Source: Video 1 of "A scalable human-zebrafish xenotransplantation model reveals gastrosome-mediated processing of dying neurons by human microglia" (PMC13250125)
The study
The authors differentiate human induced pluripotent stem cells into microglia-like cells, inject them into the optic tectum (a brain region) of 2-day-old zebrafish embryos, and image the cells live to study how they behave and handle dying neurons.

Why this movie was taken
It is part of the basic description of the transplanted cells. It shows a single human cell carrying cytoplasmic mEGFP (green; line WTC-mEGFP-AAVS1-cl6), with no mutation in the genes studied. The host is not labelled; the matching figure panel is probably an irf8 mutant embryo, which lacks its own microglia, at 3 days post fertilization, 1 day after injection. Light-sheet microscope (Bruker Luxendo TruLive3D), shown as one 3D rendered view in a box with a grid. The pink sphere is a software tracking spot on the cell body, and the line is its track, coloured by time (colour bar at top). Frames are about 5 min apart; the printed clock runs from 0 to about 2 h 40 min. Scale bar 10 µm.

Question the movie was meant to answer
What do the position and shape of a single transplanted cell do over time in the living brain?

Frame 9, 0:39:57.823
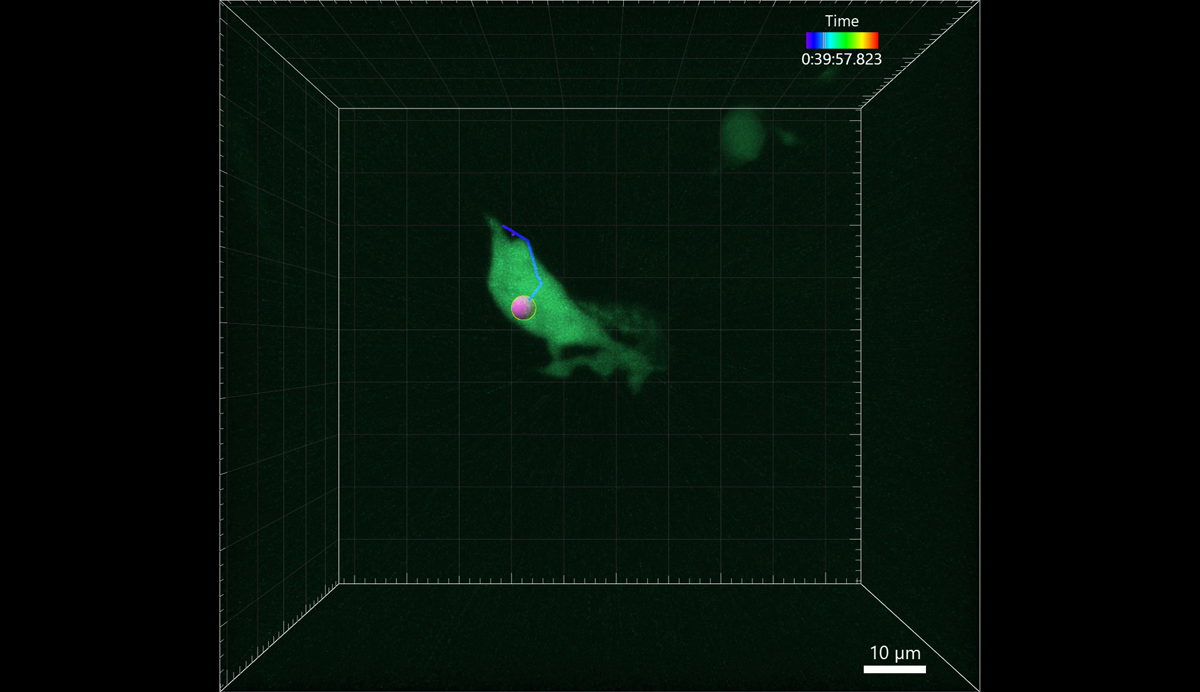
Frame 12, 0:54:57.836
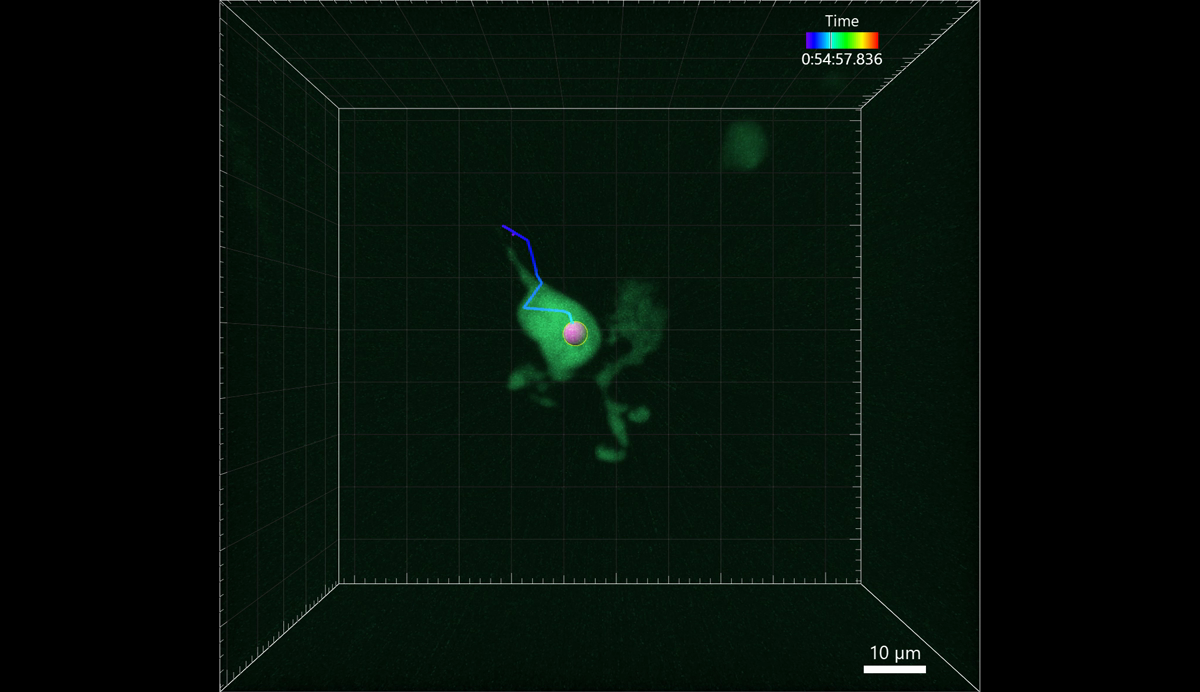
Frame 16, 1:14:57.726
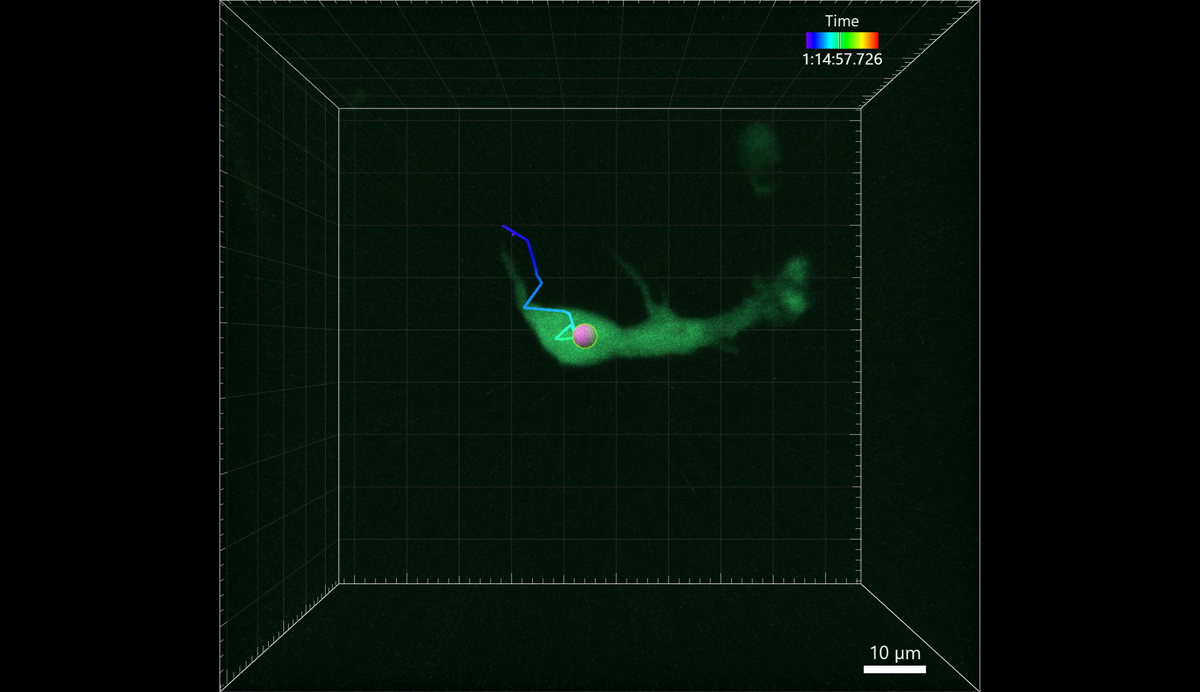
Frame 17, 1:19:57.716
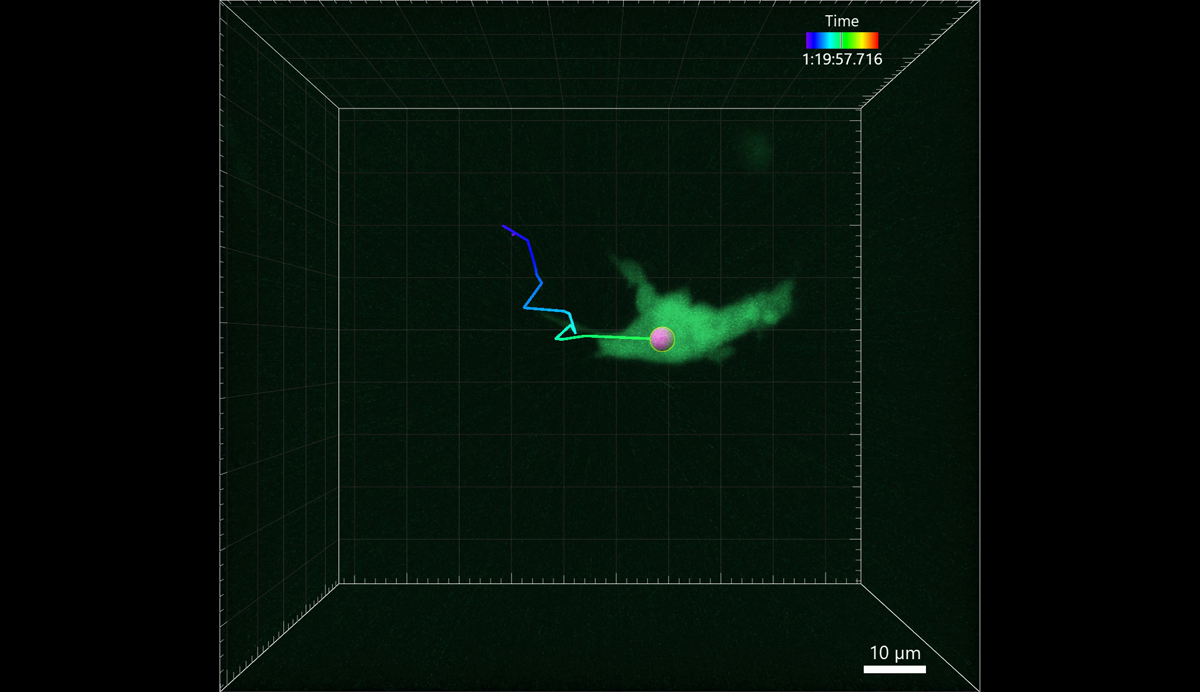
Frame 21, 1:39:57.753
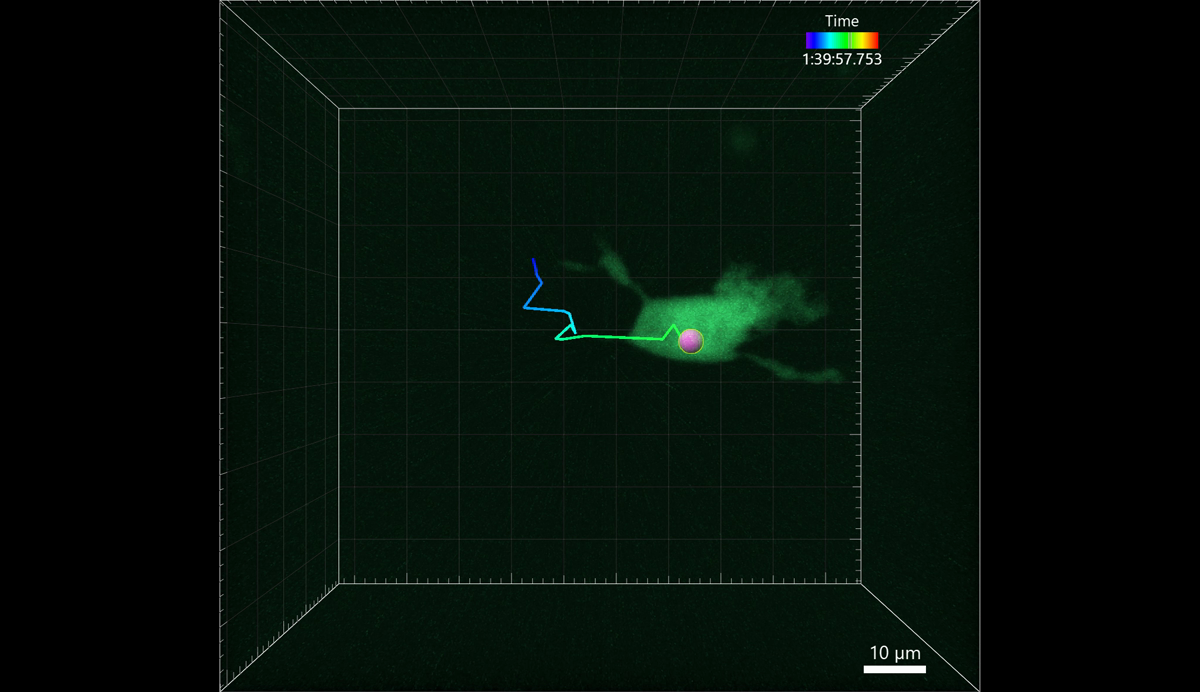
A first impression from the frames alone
Tail tip held at one tissue point for about 35 minutes, and its loss coincides with the 5-minute lunge. Seen: from about 0:40 to 1:15 the end of the rear tail stays within roughly 2-4 µm of one point, next to the start of the drawn track. Meanwhile the body advances, the tail lengthens, and it swells and thins repeatedly. Between 1:15 and 1:20 the tail is lost apart from a faint thread, and in the same interval the body makes its largest step (about 11-13 µm). The notes describe the tail and the lunge but do not link them. Inference: the tail may be a rear anchor that stores tension, with its release allowing the lunge. The lunge would then be timed by rear de-adhesion as well as by filling of the front arm. Caveats: there is one event, order within the 5-minute gap is unknown, and the body barely moved from 0:55 to 1:15 anyway.

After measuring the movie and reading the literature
Cell leaves a restless tail before lunging
One human microglia-like cell in a fish brain kept a rear arm reaching back to roughly one place for half an hour, but that arm was constantly reshaped and had begun to withdraw in the same five minutes in which the cell was already pouring into its front arm, so this looks more like ordinary crawling than a taut anchor whose release set off the lunge.

What cannot be settled comes first. The rear-anchor idea needs the order of tail withdrawal and body movement, and a cut or force marker. Frames are 5 min apart, there is one view, one cell and one event, so the mechanism is untested.

The tail is real. From 0:40 to 1:10 its tip stays within 0.4-3.5 µm of one mean point while the tail grows from 4.4 to 13.0 µm. It is not a steady line: the tip shifts up to 5.2 µm between frames, and the tail alternates between a thread and a broad lobe.

The timing needs correcting. By 1:15, before the big drawn step, the tip has withdrawn 4.3 µm and its old position is near background. In the same interval the centroid of the cell's fluorescence shifts 8.8 µm as the front arm fills; it shifts 7.8 µm in the next, and no other step exceeds 4.3 µm. The drawn spot, a manually corrected marker, shows only the second, as 12.7 µm. Against my reading, the widest part of the body moved just 1.5 µm in the first interval and 15.4 µm in the second, after the tip had withdrawn. A rear-first sequence is therefore not excluded. Part of the tail's old path carries signal again at 1:25, so the loss was not total or final.

Comparisons lean against a needed release. A second arm keeps its tip within about 1 µm during the lunge. In Video 2, five steps of about 5 µm or more occur in 3 of 5 tracked cells. By eye all five follow a front arm or ruffle, and none shows a held tail being lost. This is weak: one rear was hidden by a neighbour, one had a stationary blob of unclear ownership behind it, and the hand-corrected spots jitter by up to 4.8 µm. Videos 3, 4 and 11 were only sampled.

The best reading for this cell is front-led crawling: extend an arm, fill it, bring up the rear. That is inferred. Fig. 2A plots the same track, and the text mentions extension and retraction; I found nothing on the tail. The nearest opened work is trailing-process retraction with soma movement in cultured Schwann cells. Macrophages without RhoA and RhoB keep long tails yet move their bodies faster. What remains new is a single example in a new setting.

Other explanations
1. Rear anchor under tension whose release permits the lunge (first reader): about 15%. For: tip withdrawal at 1:10-1:15 precedes the largest body step. Against: mass was moving forward in that same interval; the tail grew fat at 0:50-1:10 with the body nearly still (disk steps 0-0.6 µm over frames 12-15); tail signal reappears on the old path; 0 of 5 Video 2 steps show it.
2. Exploratory or phagocytic arm held on a dying neuron near the start point: about 10%. For: lobed swelling; the authors show such arms and failed cups elsewhere. Against: no apoptotic marker in this movie and no ring-shaped cup seen, so it is untested.
3. Rendering, depth or drift effect: about 5%. For: one projected view; dimming of the tip could partly be depth. Against: the grid is fixed and the second protrusion does not shift with the tail tip.

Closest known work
Nearest opened: PMC3522601 (passages), cultured bipolar Schwann cells. Same: leading arm, soma step, trailing arm retracted. It reports that front F-actin disruption stops the soma and leaves the trailing process, and that rear myosin II inhibition collapses the trailing process and speeds the soma. Differs: cell type, culture, causal tests. Left as new: only that one microglia-like cell in living brain shows a tail of this kind; no mechanism.
PMC4848558 (passages): human monocytes; it recalls that macrophages lacking RhoA and RhoB have very long tails yet increased body velocity, which argues against tail release as a general limit.
PMC3648797 (passages): oligodendrocyte precursors swell at the soma front before saltatory jumps; similar front-first order, no tail.
PMC5863766 (passages): Dictyostelium starts front-first or rear-first by cue; 1-s imaging was needed to order them.
PMC9674339 (passages): zebrafish tectal microglia branches extend about 6 and retract about 3.6 µm/min, phagocytic ones about 20 µm long; no tail anchoring in passages returned.
Not opened, abstracts only: PMC6863396 (rear retraction under low membrane tension), PMC11790904 (leading-process tension and soma translocation in neurons).

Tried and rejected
Inscribed-disk centre as soma marker: it jumps along an elongated body (8.5 µm at frames 5-6, 7.9 at 27-28), so it is reported beside the fluorescence centroid; the two disagree on when the lunge starts. Automatic tips from frame 17 on lock onto the drawn track line, so frame 17-18 tips were read by eye and checked with line profiles and three control lines. Frame 13's tail was split by the track mask. The first combined script returned nothing, rerun as checks. Total tail detachment was rejected (signal returns in frame 18). The automatic spot linker for Video 2 linked 156 steps but missed the 9.2 µm one by pairing it with a neighbour; that step is by hand from a check and agrees with the drawn track. Reading the stationary blob in Video 2 as a second held tail was rejected because its owner is unclear.

